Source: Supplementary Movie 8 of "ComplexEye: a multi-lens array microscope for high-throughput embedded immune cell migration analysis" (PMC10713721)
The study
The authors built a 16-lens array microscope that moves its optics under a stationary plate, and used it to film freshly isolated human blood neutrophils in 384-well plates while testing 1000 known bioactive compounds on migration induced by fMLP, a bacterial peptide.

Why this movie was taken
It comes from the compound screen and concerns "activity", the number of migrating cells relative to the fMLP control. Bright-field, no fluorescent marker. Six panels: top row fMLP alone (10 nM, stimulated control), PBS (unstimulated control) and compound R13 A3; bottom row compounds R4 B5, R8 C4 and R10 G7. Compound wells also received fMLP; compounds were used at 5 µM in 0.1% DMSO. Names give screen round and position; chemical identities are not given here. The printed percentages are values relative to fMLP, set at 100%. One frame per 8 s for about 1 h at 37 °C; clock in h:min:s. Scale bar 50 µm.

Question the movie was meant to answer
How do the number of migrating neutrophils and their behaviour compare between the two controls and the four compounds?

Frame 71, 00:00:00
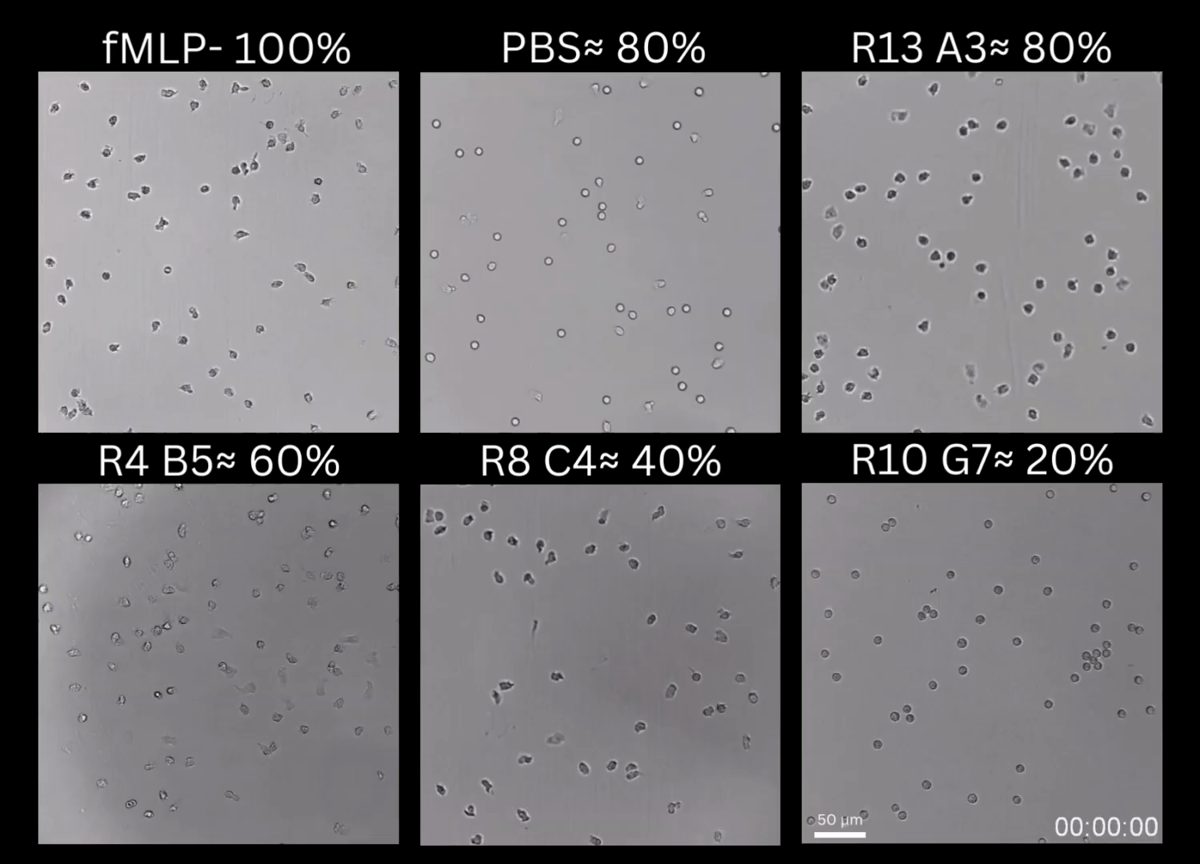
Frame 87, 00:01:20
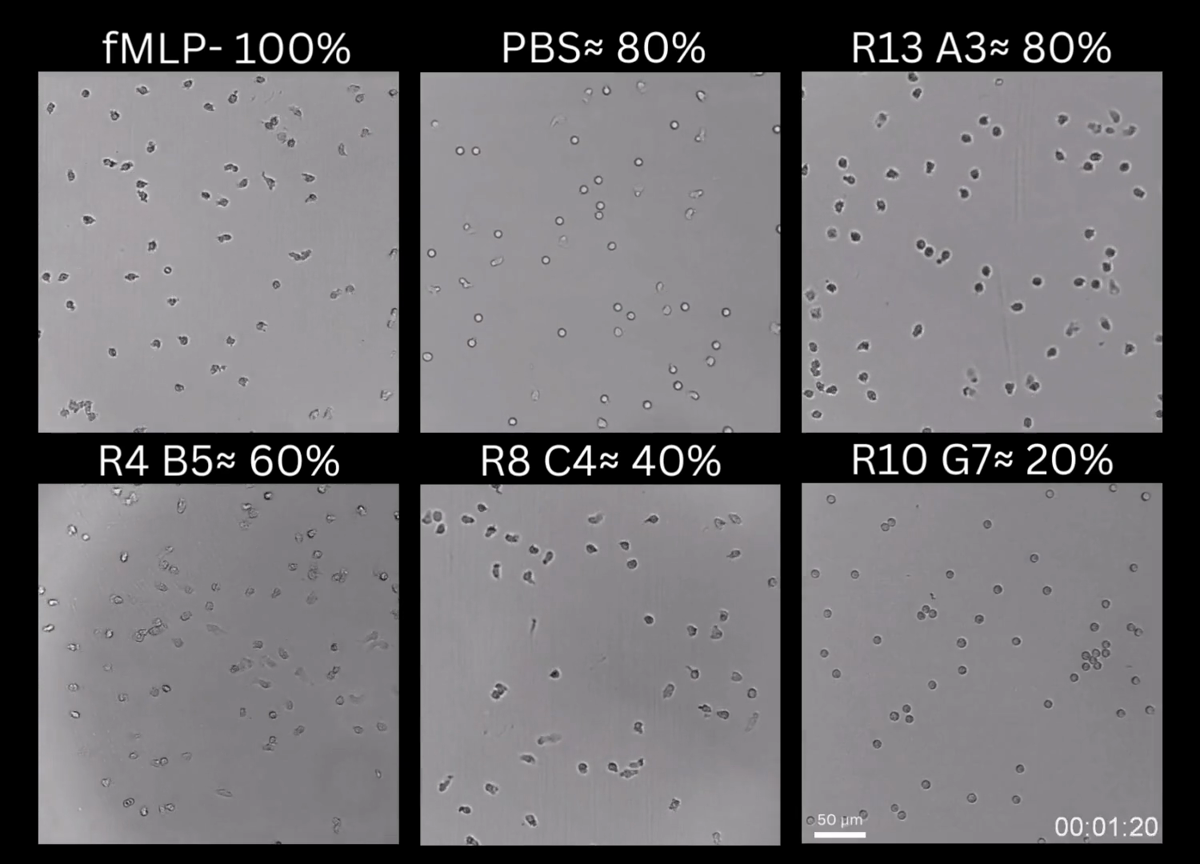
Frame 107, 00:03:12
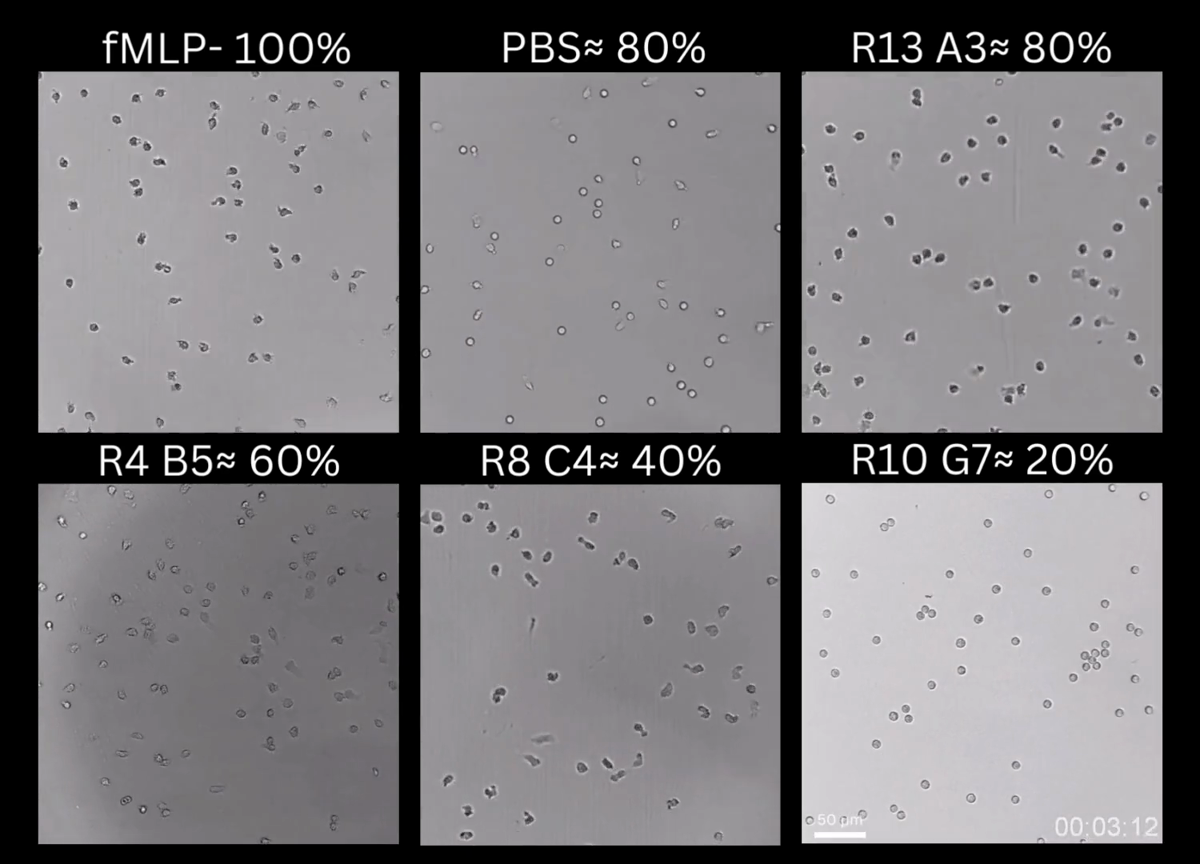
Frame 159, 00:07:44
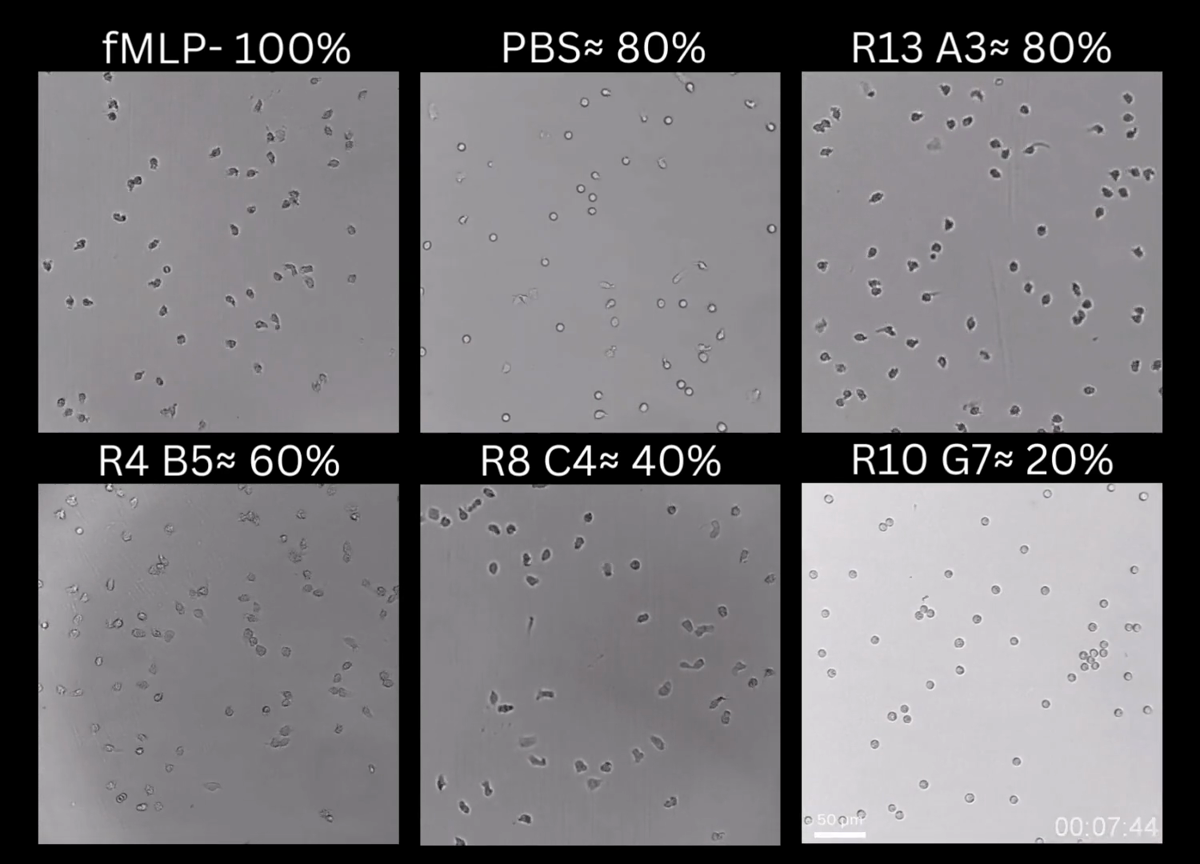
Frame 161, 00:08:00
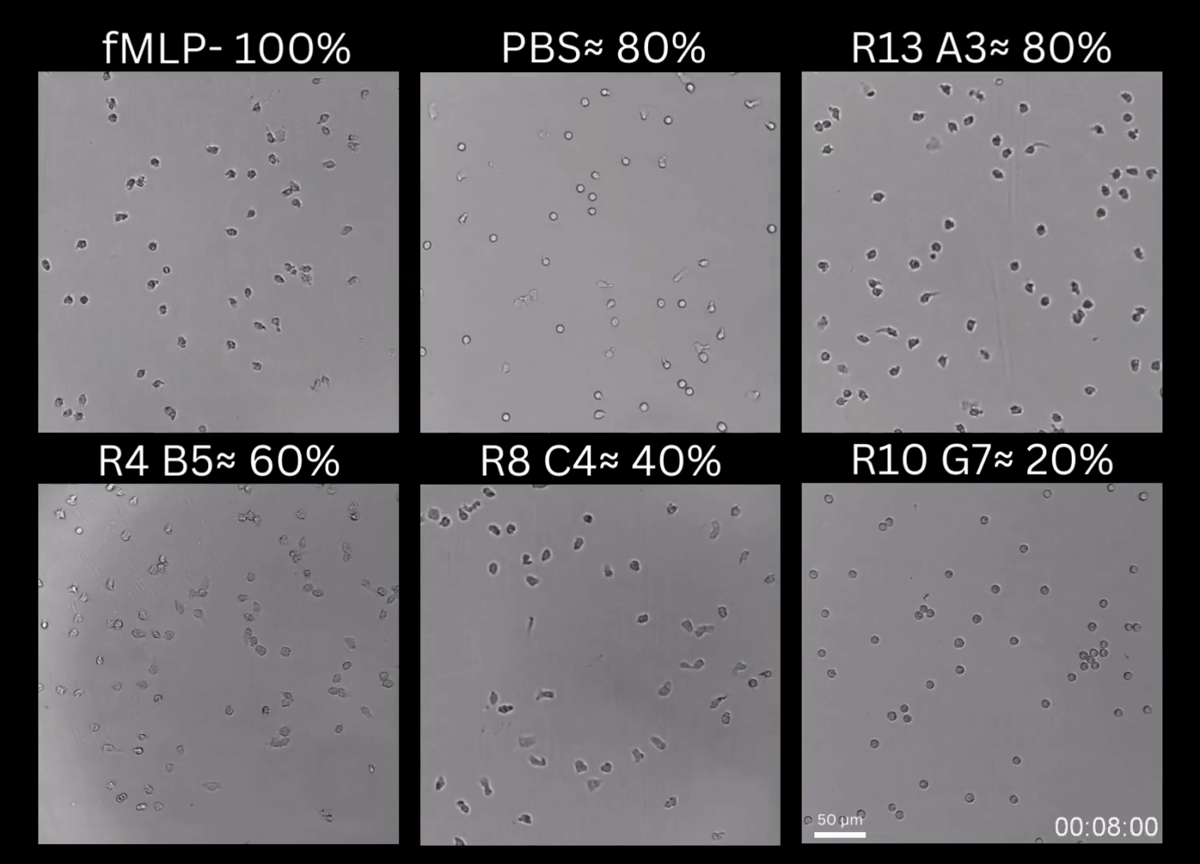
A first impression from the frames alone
R10 G7 cells with fMLP are quieter than unstimulated PBS cells, so the block probably goes beyond the fMLP receptor. Seen: R10 G7 cells are almost all round from the first frame and show no visible polarization in an hour. PBS cells, which received no fMLP, include a changing minority that flattens and crawls tens of micrometres. Inference: simple FPR1 antagonism should return cells to the PBS state, including its spontaneous bouts. Losing those too suggests a target shared by priming or adhesion-driven activity and fMLP (Gi/PI3K, Rac, actin, integrin engagement or energy supply), or reduced viability. The effect is already complete at clock zero, so it began before imaging.

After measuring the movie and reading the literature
Silenced white cells, filmed under a doubtful label
White blood cells in the well labelled R10 G7 stay round and almost still, quieter than the unstimulated cells shown, but the same film appears elsewhere in the paper as R10 G6, a compound listed as hitting PI3K/AKT, so the drug named on the movie is probably the wrong one.

What cannot be tested comes first. These files hold no viability stain, no compound-only well, no second stimulus and no PBS well of known round. The mechanism is therefore inference. What follows describes one well per condition.

Unstimulated neutrophils in the PBS well are not silent: they flatten, crawl and stop. The well labelled R10 G7 received fMLP plus a compound and is far quieter. Net moves above 4 µm in two minutes occur in 4% of intervals, against 29% for PBS and 82% for fMLP. Sixteen of 66 long tracks exceed 10 µm: five are debris, two sit in a clump, and nine are round cells that all shift up and left, as drift would. Shape changes over two minutes in 4 of 757 intervals, against 202 of 778 for PBS and 403 of 742 for fMLP. By eye, 0 of 48 crops were not round, against 17 of 48 for PBS. Two cruder automatic shape indices saw no difference, probably because uneven shading breaks their masks. PBS itself quietens during the hour, so the contrast is strongest early.

The label is doubtful. Movie 9 shows the same well as R10 G6: 582 of 651 detected positions coincide, against 53 for flipped controls. Fig. 5d, also labelled R10 G6, shows part of the same field. Published speed is about 13% of fMLP for R10 G6 and 51% for R10 G7; the footage runs at 10-16%. Published activity is less decisive: 14% for R10 G6 and 9% for R10 G7, and my 4% is nearer the latter. Overall R10 G6 is favoured, at about 85%.

R10 G6 is listed as targeting PI3K and AKT, R10 G7 as targeting VCP. Neither is the fMLP receptor, so the reader's direction is reasonable, but the annotation supports it more than the pixels do. The nearest paper I opened, PMC4320071, shows PI3K inhibitors suppressing non-gradient neutrophil migration to CXCL8 and low-dose GM-CSF, with exceptions at high GM-CSF. Toxicity or energy loss remains open: most cells keep crisp outlines, but at least one edge cell deteriorates.

Donor variation is unlikely as the whole answer, because all plotted PBS rounds, down to about 32% moving, exceed both compounds. Yet the PBS clip is reused in Movies 7 and 8.

The drop below PBS is already plotted in Fig. 5b, without comment. What I add is a probable labelling error that would send a follow-up after VCP instead of PI3K/AKT.

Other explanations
1. Footage really is R10 G7 (VCP), and Movie 9 plus Fig. 5d are wrong: about 15%. For: R10 G7 has the lowest activity in the paper (9-10%), close to my 4%. Against: published speed half of fMLP, whereas the footage is at 10-16%.
2. Toxicity, ATP loss or death as cause: about 25%, untested. For: 4 of 757 shape changes is close to inert; at least one edge cell turns faint and irregular by 51 min. Against: most cells keep a crisp outline for the hour, which rules out widespread lysis only.
3. Donor, plate or handling difference as the main cause: about 10%. For: the PBS clip is reused and has no stated round; PBS rounds range about 32-77% moving; this PBS well itself quietens. Against: every PBS dot lies above R10 G6 (14%) and R10 G7 (9%).
4. Loss of adhesion: cannot be separated; the 9 displaced cells creep round and in one direction, which fits weak attachment plus flow.
5. Pure FPR1 antagonism: under 5%, by annotation and by the drop below PBS; no receptor test exists here.

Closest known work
PMC10713721 (source, opened): plots both compounds below PBS and lists targets; what is left as new is only the double label of one well and the frame-level description (4 of 757 shape changes).
PMC4320071 (nearest outside paper, opened): human neutrophils in 3D collagen; wortmannin, PI3Kγ and PI3Kδ inhibitors cut CXCL8 and low-dose GM-CSF chemokinesis, while wortmannin and the PI3Kγ inhibitor fail at high-dose GM-CSF; fMLP said to migrate like CXCL8 (data not shown). Same: PI3K inhibition stops non-gradient migration for more than one receptor. Differs: 3D gel, and no test of inhibitor on unstimulated motility in the parts I read.
PMC2518103 (opened for keywords, no match; abstract opening read): PI3K activation polarizes HL-60 cells, and it notes migration can occur without PI3K, which speaks against PI3K being strictly required.
PMC10741629, PMC10507112: abstract openings only. One search for VCP and neutrophil migration returned no match.

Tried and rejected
Mask outlines merged neighbours and halos; replaced by peak tracking, whose first run crashed. Elongation and mask roundness failed to separate PBS from R10G7 and are reported as contrary; shape correlation over 2 min replaced them and was checked on fMLP as positive case. Rejected: frozen or repeated video (no duplicate R10G7 frames; debris keeps tumbling). Rejected: Movies 8 and 9 show similar but different wells (582 of 651 matches).

